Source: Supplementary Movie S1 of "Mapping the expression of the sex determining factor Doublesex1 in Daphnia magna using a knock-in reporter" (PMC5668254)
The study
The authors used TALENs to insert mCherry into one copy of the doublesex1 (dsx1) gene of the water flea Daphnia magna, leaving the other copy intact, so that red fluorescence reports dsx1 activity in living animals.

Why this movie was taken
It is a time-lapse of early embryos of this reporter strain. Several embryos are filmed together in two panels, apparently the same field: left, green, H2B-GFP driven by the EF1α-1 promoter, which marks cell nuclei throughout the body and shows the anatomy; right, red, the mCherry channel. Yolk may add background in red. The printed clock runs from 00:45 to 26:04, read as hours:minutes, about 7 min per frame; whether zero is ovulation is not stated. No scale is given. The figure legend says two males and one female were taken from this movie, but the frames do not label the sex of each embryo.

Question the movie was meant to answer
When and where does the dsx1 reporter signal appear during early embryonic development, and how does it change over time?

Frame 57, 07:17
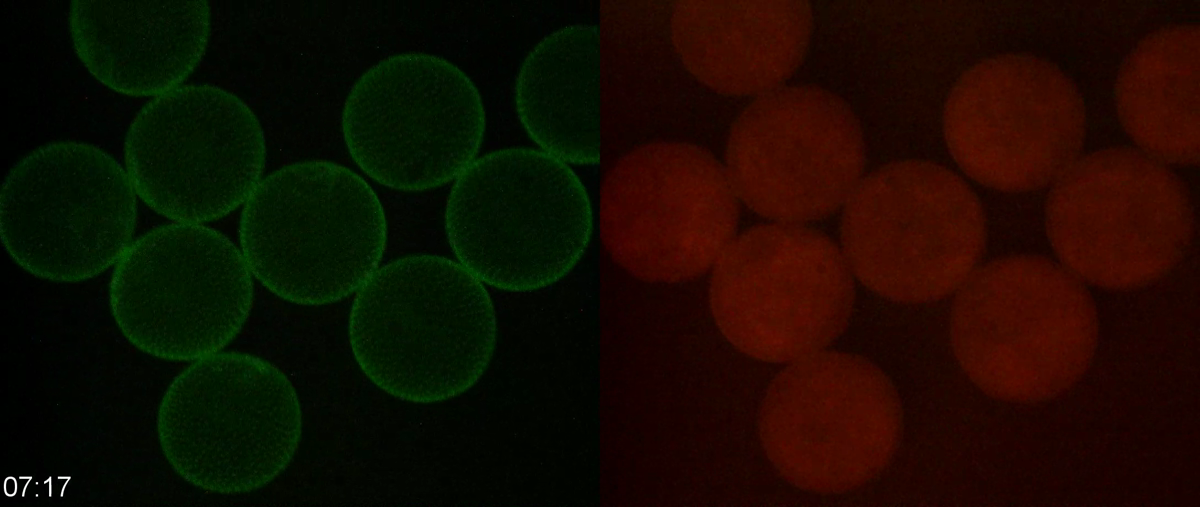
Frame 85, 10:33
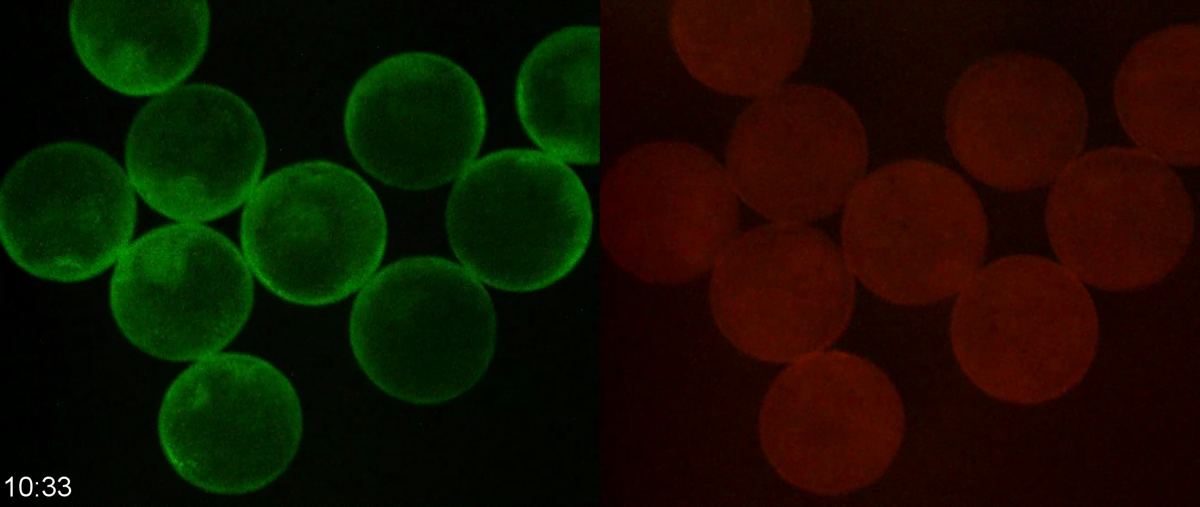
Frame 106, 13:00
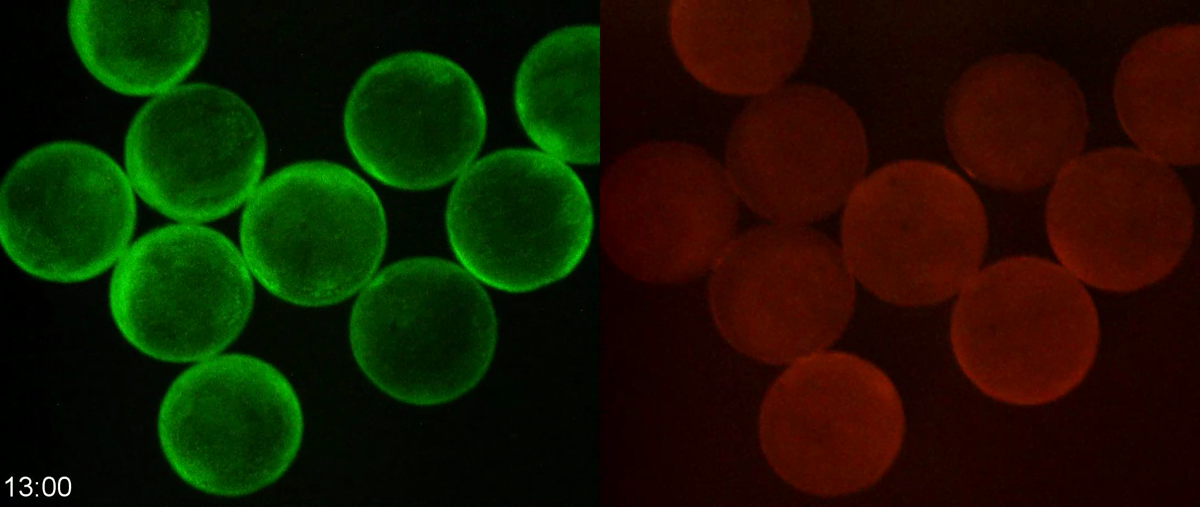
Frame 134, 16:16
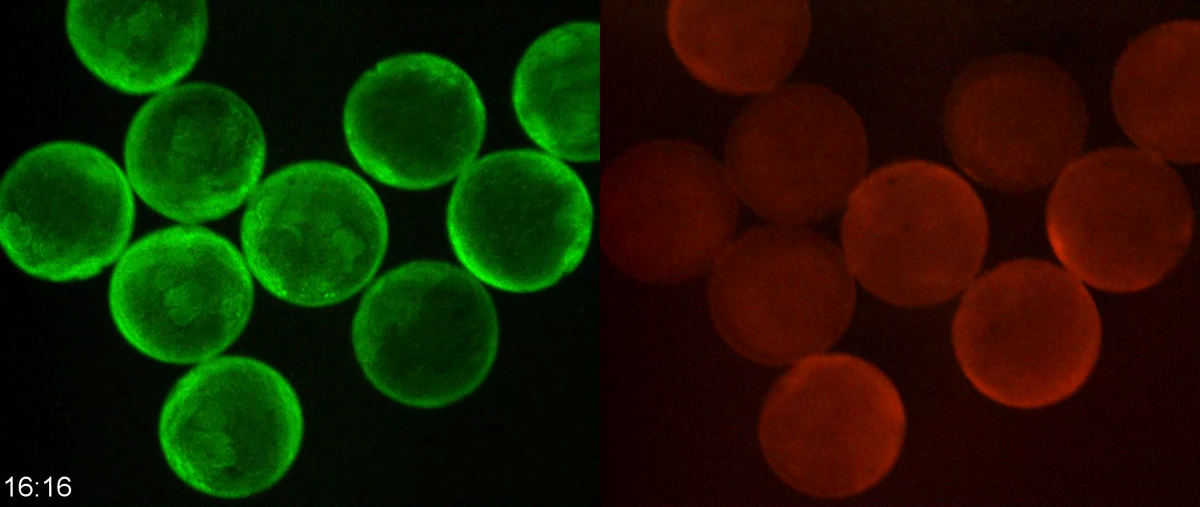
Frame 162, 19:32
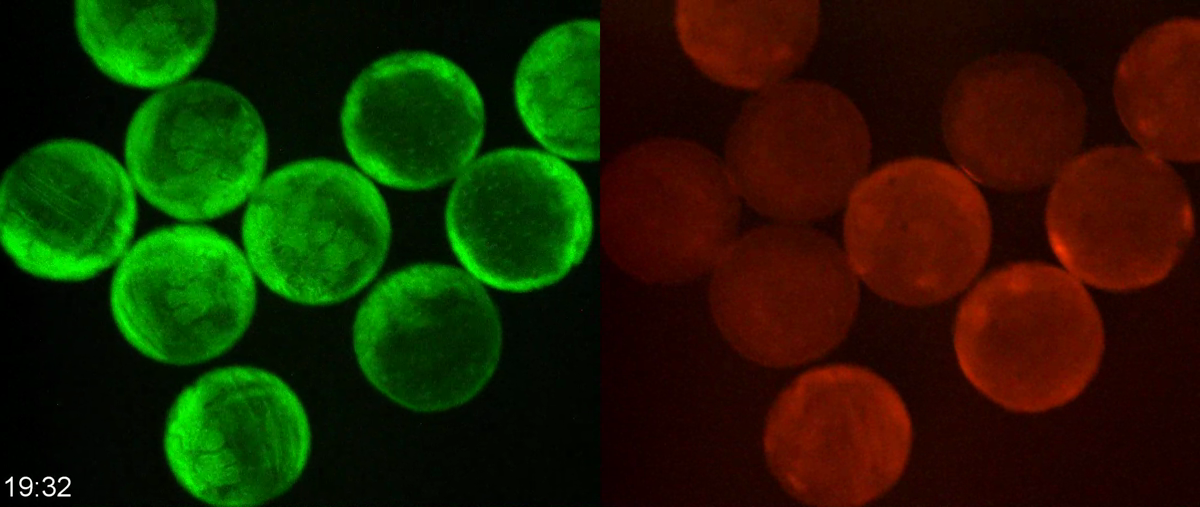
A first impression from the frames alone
The first male-type mCherry rise is embryo-wide, hours before paired head foci appear. Seen: from about 08:20-09:25 six embryos depart from the shared decline of the other four, and by 16:16 their whole discs are roughly 1.5-1.8 times brighter, including away from local maxima. Small foci come only at about 17:19-17:54. Inference: dsx1 may have an early broad low-level phase followed by a regional phase, perhaps a body-wide response to the maternal sex signal that later narrows to dimorphic organs. Out-of-focus light from a few strong cells in a widefield view, or mCherry carried by spreading cells, are alternatives.

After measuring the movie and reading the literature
Red male-gene reporter brightens beyond its known patches
In five measurable water-flea male embryos carrying a red reporter for a male-determining gene, but not in most of the rim of four reporter-free brothers-in-type, the edge brightens in every clear direction by about 12 hours after ovulation, yet one side is brighter from early on, so a separate body-wide first phase is not shown.

The decisive test, optical sections or dsx1 in situ at 8-12 h, is not in this material. What follows shows where red light rises, not which cells make it.

Sex in Daphnia is set by the mother's environment, and males switch on dsx1. The first reader saw six of ten embryos brighten as whole discs hours before head foci and proposed a broad early phase.

The supplement supplies a control: the six are reporter males, the dim four reporter-free males with the same H2B-GFP; the clock is hours after ovulation. All six disc centres leave the control course at 08:34-09:51 and reach 1.29-1.55 times baseline at 16:16; controls stay at 0.92-1.06. The rise is reporter-dependent.

Breadth is weaker. Bright neighbours contaminate rims, so I kept only sectors clear of them: 22 of 22 in five reporter males rise over 10% above the control median, against 3 of 14 in four controls. But only 16 of 22 have done so by 10:00. LR rises all round within half an hour; in B the last sectors lag by three hours, and the clear sectors of C and R rise at 10:47-11:22. Far-side excess forms a rim, as a surface layer would, in two of five (LR, R) and is flat, as glare would be, in three (TL, C, B).

Nor is it a broad phase that comes first. One side is already 1.4-3.9 times the other at 09:30, and crescents are clear by 10:12-10:54. Comparing with head foci at 17 h missed this earlier regional domain, by inference the paper's blastopore/cumulus and posterior signal.

Movie S2 repeats the crescent but not the early all-round onset. Of contact-free sectors 19 of 20 rise in five males, some as late as 12:22-15:24, and 11 of 24 rise in four females that also carry the reporter.

The paper calls the first mCherry localised at about 11 hpo, with females similar but weaker. It plots no intensity trace, and gives no imaging settings in Methods; Fig. 8 males look brighter all over, uncommented. Its qPCR has dsx1-alpha up by 6-9 h, and Vrille work puts male up-regulation at 6-9 h, so a reporter rise from 08:34 is expected. Whole-body reporter is in print only after knockdown at 48 h.

Verdict: reporter-dependent brightening is real in six of six embryos and somewhat earlier than the paper's first call. Light outside the named domains is real in five scored embryos, but its cellular origin is open. The broad-then-focal order is not supported and the maternal-signal cause is untested.

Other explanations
1) Regional cells only, rest is out-of-focus or scattered light (about 0.4). For: far-side excess is flat from rim to interior in 3 of 5 (TL, C, B at 10:54), as glow would be; far sectors of B and clear sectors of C and R lag. Against: a rim-brighter far side in 2 of 5 (LR, R). The near/far ratio rises from 09:30 to 16:16 in TL, B, LR and R but not in C (3.9 to 3.3), so the fixed-source argument against glare is mixed.
2) mCherry made in few cells and carried by spreading cells (about 0.2). For: mesendoderm expansion at 6-11 h, lagging sectors. Against: near-simultaneous rise in LR. Not separable here.
3) Autofluorescence, bleaching, swelling, clutch difference (about 0.05). For: '-' embryos start brighter; some '+' embryos grow by 1-2 px; UL's two clear sectors and one U sector cross at 11:43-12:11. Against: controls mostly flat; disc centres rise; radius-matched profiles keep the excess.
4) Gamma or gain drift: cannot make six of ten rise alone, but makes fold values unreliable.

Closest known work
Nearest: PMC5668254 (source, opened): same movie and the same male-stronger reporter, localised, from about 11 hpo. Left as new: a reporter-dependent rise measurable from about 08:34-09:51, and excess outside the named domains.
PMC5667737 (opened at passages): Dsx1-alpha non-sex-specific before 6 hpo, male-specific at 6-9 hpo via Vrille; makes the earlier rise expected; early RNA not localised.
PMC9043111 (review, passages): repeats the two-domain account at 11 hpo.
PMC8351930, PMC9565731 (passages): whole-body mCherry in males after Shep or CELF1 knockdown at 48 h. PMC12286036 (passages): body-wide mCherry in HP1-1 knockdown females at 48 h. All late and perturbed.
PMC7458346 (passages): dsx1 mutants, no early spatial series in the passages read.

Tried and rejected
Read the dim four as females: rejected (Fig. S6). GFP bleed-through: rejected by the H2B-GFP controls and by weak, sign-changing correlation with GFP. All-sector rim test: contaminated by neighbours, replaced by contact-free sectors. Fixed annulus could be faked by swelling: profiles rescaled to fitted radius keep the excess. My earlier claim that the near/far ratio generally argues against glare was narrowed, since C goes the other way. Dip near 12:25: blank red frame 101. A check returned nothing and was replaced by; later S2 profiles of a check were truncated and not used.

